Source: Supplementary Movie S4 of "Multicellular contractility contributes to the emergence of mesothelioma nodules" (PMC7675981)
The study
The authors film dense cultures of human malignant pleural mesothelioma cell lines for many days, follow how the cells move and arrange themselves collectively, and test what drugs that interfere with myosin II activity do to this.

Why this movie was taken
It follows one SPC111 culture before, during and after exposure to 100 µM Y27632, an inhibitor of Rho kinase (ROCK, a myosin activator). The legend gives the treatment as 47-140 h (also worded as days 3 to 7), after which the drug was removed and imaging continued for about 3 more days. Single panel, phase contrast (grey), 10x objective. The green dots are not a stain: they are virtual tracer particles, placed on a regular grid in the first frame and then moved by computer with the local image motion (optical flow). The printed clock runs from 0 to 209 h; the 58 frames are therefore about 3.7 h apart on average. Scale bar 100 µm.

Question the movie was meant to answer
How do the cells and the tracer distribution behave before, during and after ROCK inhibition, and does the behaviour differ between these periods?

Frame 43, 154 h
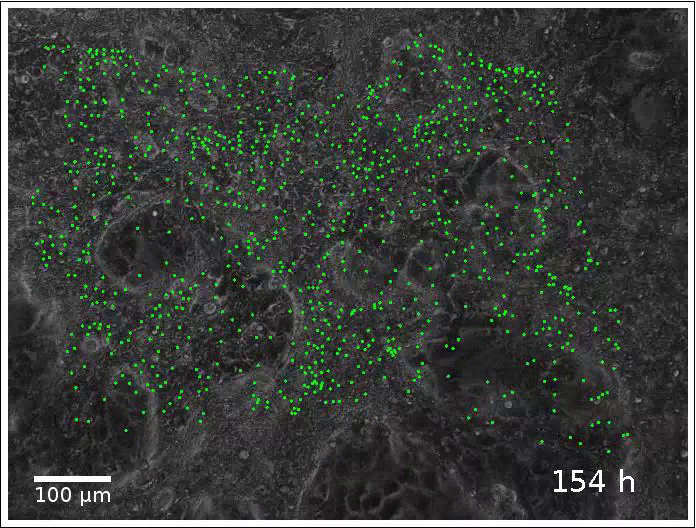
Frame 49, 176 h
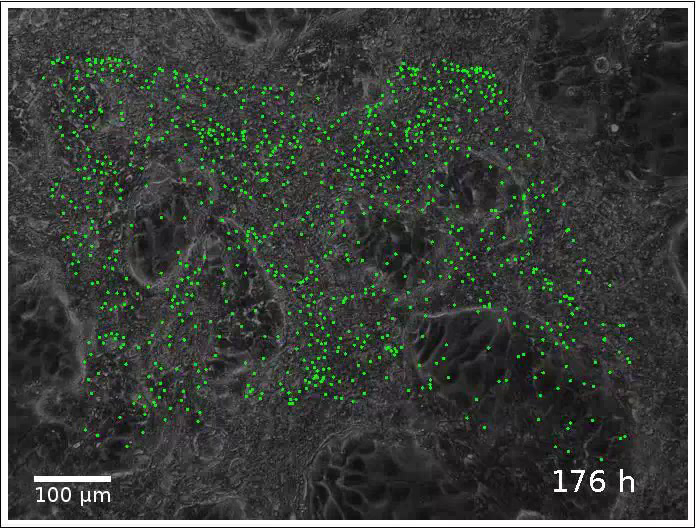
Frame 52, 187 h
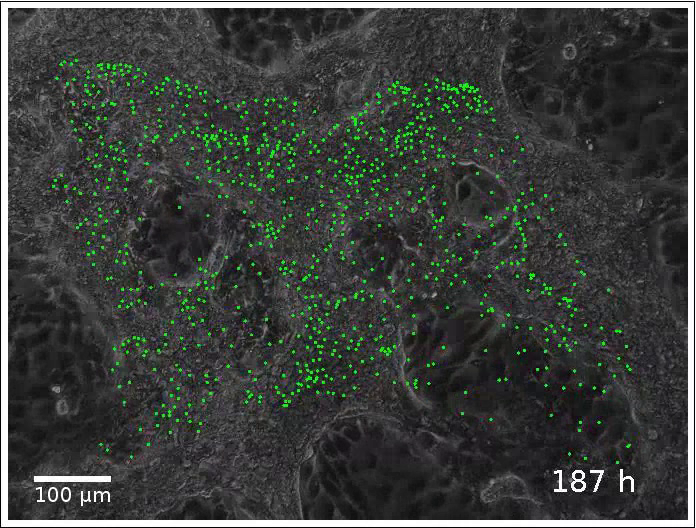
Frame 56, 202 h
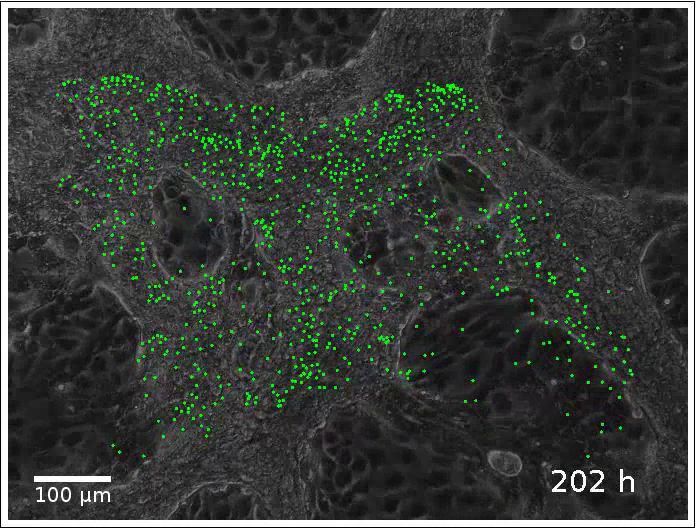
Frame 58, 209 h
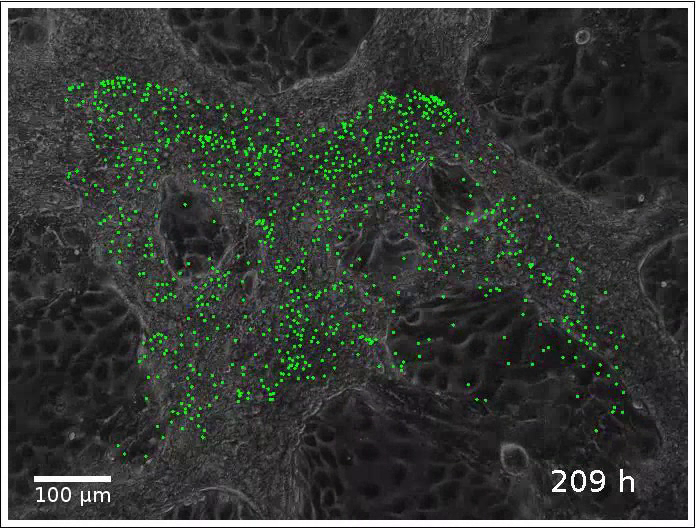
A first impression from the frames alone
Widening island reveals more cells of similar size, favouring uncovering over stretching. Seen: from about 165 to 209 h the left island grows from roughly ten visible polygonal cells to several dozen. The cells do not look correspondingly larger, and no bare gap opens. Tracers next to the island move inward with the rim, and almost none are left in the newly exposed area. Inference: if the island grew by stretching, its cells should enlarge with it. Similar-sized cells in larger number, without tracers, better fit an attached layer that was already under the thick tissue, or cells that moved in or divided. The thick tissue would then slip over a basal sheet, like a cellular film dewetting from a cellular substrate. The notes raised two layers but did not use cell size and number to separate the options.

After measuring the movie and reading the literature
Growing cell island keeps cell size, not decisive
In one mesothelioma culture a patch of flat cells between thick ridges shows roughly three times more cells of similar size as the ridge pulls back, but the patch is cut off by the picture edge and the detail inside it next to the ridge moves along with the ridge, so this does not show the ridge slipping over a fixed hidden layer.

What cannot be tested comes first: phase contrast does not show whether cells lie under the thick tissue, frames 3.7 h apart cannot count divisions, and the island runs off the picture. The inference to uncovering therefore stays undecided.

After ROCK inhibitor washout, SPC111 cells gather into contractile ridges around islands of flat cells. In this one island the rim retreats about 94 um from 165 to 209 h. The visible area grows 3.3-fold, segmented cells rise from 8-15 to 35-45, and typical area stays near 600 um2. The starting size rests on 1-3 complete cells and the segmentation is rough, but a threefold enlargement is absent.

The two discriminating arguments fail. With the island cut by the frame, a 94 um advance may be a small strain of a large sheet, and more cells appear in a cut window whenever its rim moves. Tracers were never seeded left of x = 44 px, and the leftmost ride with the rim; ground without tracers behind them fits every hypothesis.

A fixed sheet being uncovered should be still right up to the rim. Instead, details 15-45 px inside it move at about 0.6 of rim speed. None of 16 mismatched nulls reaches this, and 6 of 7 frame pairs agree; pair 53-54 does not. Beyond 60 px motion is indistinguishable from none. Some interior motion continues when the rim is nearly still, and a bright particle stayed put while the rim passed on. Clean slip and uniform stretch both fit poorly. A mixture fits best (0.55): dragging beside the rim plus cells from the frame edge, division or the thick tissue. That the moving details are flat cells, rather than rim overhang, is inferred.

One nearly enclosed island in untreated S3 grows 1.9-fold. Cells first enlarge at nearly constant number, then numbers rise. Its motion test is weaker and non-monotonic. Islands in S1 and S2 were seen but not measured.

The source paper already says that nodules can form on a basal monolayer and assumes it acts as their substrate. Figure 1 shows a thin layer between nodules; Supplementary Figures S3 and S5 plot contraction and tracer spread and show islands, without island cell size or motion. Smooth-muscle multilayers retract from rigid substrates by active dewetting.

Verdict: the count and size observation is largely real in one island; the uncovering inference is undecided and is already the authors' assumption. Confocal stacks with mosaic labels would settle it.

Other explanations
(A) Mainly uncovering of a static basal sheet by slip, 0.25. For: roughly constant cell size, no gap, no measurable motion beyond 60 px, still particle; the authors describe nodules on top of a basal monolayer. Against: drag within 45 px of the rim; in S3 cells first enlarge; no layer beneath has been seen.
(B) Uniform stretching alone, 0.05. For: graded motion; S3 enlargement to frame 43. Against: no 3.3x cell enlargement, though with the island open at the frame edge the true strain may be far smaller.
(C) Division or inward migration alone, 0.1. Cannot be counted at 3.7 h. Hydroxyurea does not stop nodule formation (Fig. S2 caption), which says nothing of island cell number.
(D) Stage or whole-layer drift, 0.02. The right tracer edge (98th percentile x) goes from 571 to 592 px while the left moves about 72 px; same sign, smaller, so a small shared shift is not excluded but cannot make the 72 px.
(E) Rim cells flatten into the sheet: not separable, part of the mixture; the paper reports the phenotypes interconvert on reseeding.

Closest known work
Nearest opened: PMC7675981 (source). Same cells; assumes that the monolayer serves as substrate for the aggregating cells. Left as new: only a measured, roughly constant cell size in 1 growing island and drag of detail within about 58 um of the rim; neither proves the layers.
PMC10008632 (opened at keyword passages): smooth muscle multilayers open holes and retract by contractility, modelled as fracture then active dewetting. Same retraction; the retreat is from a rigid coated substrate, not over cells. It cites Douezan and Brochard-Wyart 2012, dewetting of cellular monolayers (not opened).
PMC10019763 (search abstract only): crisscross bilayering of myoblasts; two layers, other process.
Five searches of titles and abstracts gave no cell sheet retracting over another.

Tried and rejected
First block matching used windows touching the frame border, giving false zero motion. A fixed rim position was replaced by curved rim traces; a check's null correlation (95th percentile 0.81) showed correlation alone is not a safe filter. Only two nulls in a check, noisy (0.02 to 0.8 by bin) with overlapping intervals, so 16 nulls were run in a check. A synthetic 7 px shift is recovered as 7.0. Larger windows gave the same decline. Shrinking small island as converse test: area 11,579 to 6,910 um2, segments 9-16 to 7-11; both number and size fall, too few cells. S1 islands: cell outlines lost to compression. S4 lower-right island keeps tracers inside while expanding, viewed but not counted. A first segmentation crashed.

